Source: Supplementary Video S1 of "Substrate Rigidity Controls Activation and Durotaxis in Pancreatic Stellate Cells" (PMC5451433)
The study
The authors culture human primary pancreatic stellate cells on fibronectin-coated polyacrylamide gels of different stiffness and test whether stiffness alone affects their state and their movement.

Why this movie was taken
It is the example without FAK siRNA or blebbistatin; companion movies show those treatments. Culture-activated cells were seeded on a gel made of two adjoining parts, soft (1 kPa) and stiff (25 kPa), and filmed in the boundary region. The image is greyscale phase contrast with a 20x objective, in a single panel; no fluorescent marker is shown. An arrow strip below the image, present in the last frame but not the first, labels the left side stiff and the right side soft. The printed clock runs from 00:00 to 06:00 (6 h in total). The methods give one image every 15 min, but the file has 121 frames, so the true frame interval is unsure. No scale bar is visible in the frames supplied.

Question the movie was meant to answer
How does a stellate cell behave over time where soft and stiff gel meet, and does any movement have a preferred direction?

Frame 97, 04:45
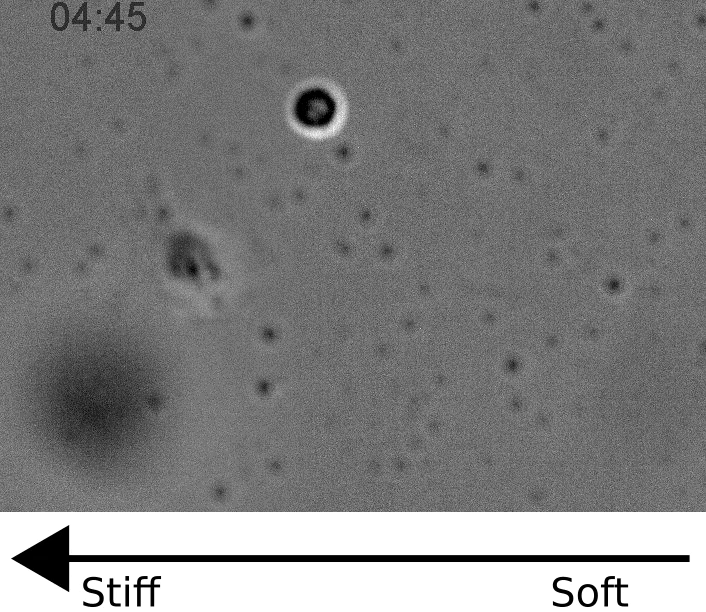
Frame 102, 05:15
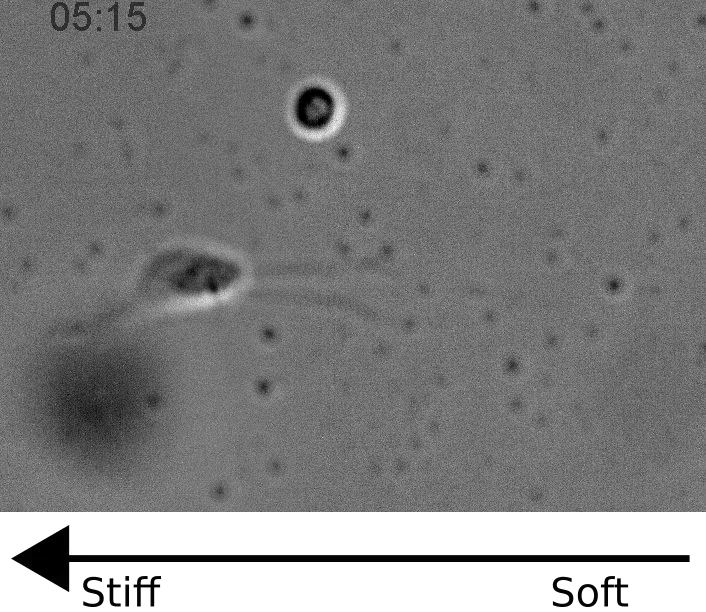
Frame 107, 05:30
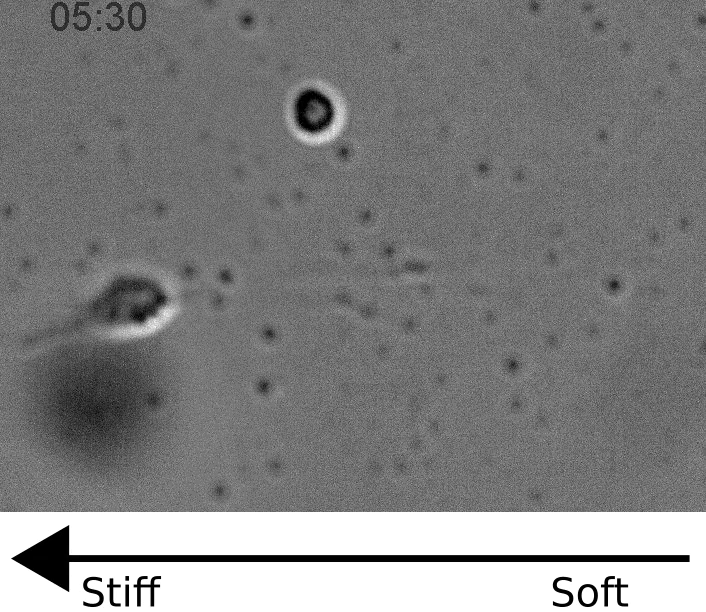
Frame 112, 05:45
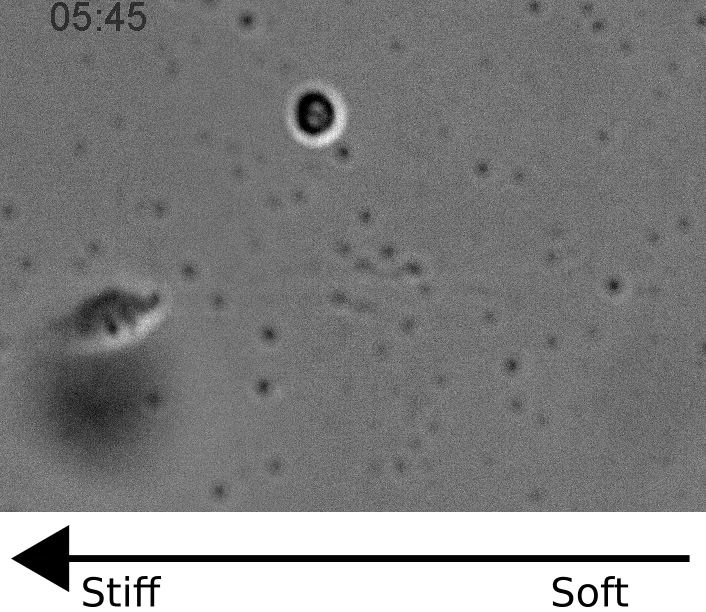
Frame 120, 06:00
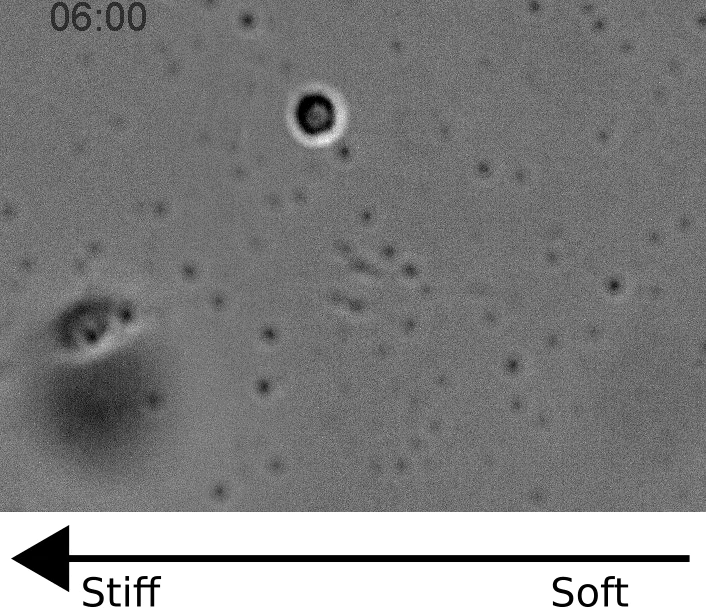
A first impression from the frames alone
Dark segments left behind become more distinct and rearrange after the strands have gone. Small dark segments appear at 05:30 on previously bare ground. By 05:45–06:00 they are more numerous or better defined, and several are short strokes with a similar oblique tilt. Meanwhile the cell has moved away and established specks remain in place. Beading of broken membrane strands, loosely tethered fragments moved by fluid, or vesicles on retraction fibres could explain this. In other migrating cells, migrasomes can enlarge on retraction fibres after the cell body departs. Continued change without a visible link to the cell is the unexplained part; fibres too thin for phase contrast may still connect them.

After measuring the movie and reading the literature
Strand ends linger behind a migrating cell
In one film of a pancreatic stellate cell crawling onto stiffer gel, small dark strokes appear along two thin trailing strands and darken and merge over 30 minutes, while faint strands are still measurable for the first 15 minutes and not in the last picture.

The deciding test of identity, a membrane or adhesion label, cannot be made on this film, and one result goes against the simplest reading: in the last picture the segments are still there while no strand to the cell can be measured.

This is one cell and one release event. The file is about 25 exposures repeated 4-5 times, so the claim rests on three pictures 15 min apart. Against the ground at 04:30 and 04:45, dark regions are absent at 05:00, weak at 05:15 and clear at 05:30, with none in a control area. Total dark area rises from 05:30 to 06:00 at 4 of 4 thresholds; the number of segments rises at only some. Drift and focus are excluded. So 'more distinct and rearranged' is real but modest, and 'more numerous' is not established.

The strands had not gone when the segments formed. Traced at 05:15 and compared with about 50 shifted copies, both strands are still measurable at 05:30 and 05:45, though far fainter, and neither at 06:00. The segments stay on the two tracks. In 3 of 5 positions the strand was already clearly dark at 05:15; the darkest spot was not on a detectable strand then. Only 1 of 3 groups moves steadily towards the cell, so I do not claim that the cell pulls them. Between 05:45 and 06:00 two groups darken and one fades: the only interval in which change continues as the link disappears.

By eye, similar dark segments occur at this cell's own front and along the nearly invisible thin edge of the FAK-siRNA cell in S2. S3's round cell has no strands and is not a real negative control.

My best reading, about 70%, is that these are outer strand ends persisting and condensing as the shafts fade, probably followed by severing. Severed fibres as the whole account, about 17%, fit 06:00 but not the earlier links. Migrasomes, about 7%, are poorly matched: strokes appear within 15 min, while the review opened gives hours. Cause and composition are untested.

The paper does not discuss this in passages read, but Fig 4b shows another control cell with short strokes near trailing-strand ends; Fig 5 shows similar edges and Fig 6 is a schematic. Swelling and merging on retraction fibres is known. What is left is one unlabelled example in a stellate cell at a stiffness boundary.

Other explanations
Severed, beaded retraction fibres relaxing passively, about 17%: for, both links are null at 06:00 and strokes merge. Against as the origin, both strands are still measurable at 05:30 and 05:45 when segments already exist. It may be the next stage of the leading account.

Migrasomes enlarging on fibre ends, about 7%: for, position and rising darkness in two groups after the link fades. Against, elongated strokes rather than round vesicles, appearing within one 15 min interval when migrasome formation takes hours; the darkest spot does not gain mass. No label, no scale bar.

Loose debris moved by fluid, about 3%: for, the right upper spot appears off any detectable 05:15 strand and group movements differ. Against, confined to the two tracks, displacements of only a few px, none in the control area.

Autonomous active fragments, about 2%: for, change over 05:45-06:00 without a measurable link. Against, a single interval, explainable by relaxation or merging.

Focus, drift or compression, about 1%: against, stable specks, drift at most 0.1 px, 0 control detections.

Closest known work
Nearest: PMC11473597 (passages opened), migrasome review. Same: membrane structures at ends of retraction fibres left behind by migrating cells; beads (retractosomes) form within minutes along broken fibres. Differs: labelled, sized vesicles; migrasomes take hours.
PMC9950420 (passages opened): puncta and swellings on retraction fibres move and coalesce. Same: local thickening and merging. Differs: fluorescent, round, other cell lines.
PMC4167701 (passages opened): integrin adhesions along filopodia shafts in fibroblasts on fibronectin glass and soft polyacrylamide gel. Same: elongated adhesions on thin protrusions. Differs: leading edge, labelled.
PMC10739161 (passages opened): fibroblasts crossing a soft-stiff boundary; trailing-edge adhesion turnover was not measured. Same geometry; no remnants in passages read.
PMC12119474 (abstract only): migrasome-associated fibroblasts in pancreatic cancer from sequencing.
Left as new: only this example, one unlabelled stellate cell at a stiffness boundary whose strand ends darken and merge over 30 min.

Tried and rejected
Withdrawn from my first version: that segments in general creep towards the cell (1 of 3 groups does so steadily), that all segments sit on strand ends seen at 05:15 (3 of 5 clearly do), and that the upper strand persists at 06:00 (null; checks gave weak, patchy signal). A check found the lower link patchy at 05:30 and absent at 05:45 with few null rows; a check, with about 50 shifted paths, finds it at both times, mostly in the half nearer the segments. Row-profile noise contaminated by the floating round cell was discarded. The x 210-270 window was discarded because an uncovered speck mimics a strand. Speck displacement as a traction test gave shifts of 1-2 px near the track, but segments overlap those patches: no claim. Focus and drift were tested and rejected. S2 was judged by eye, not measured.

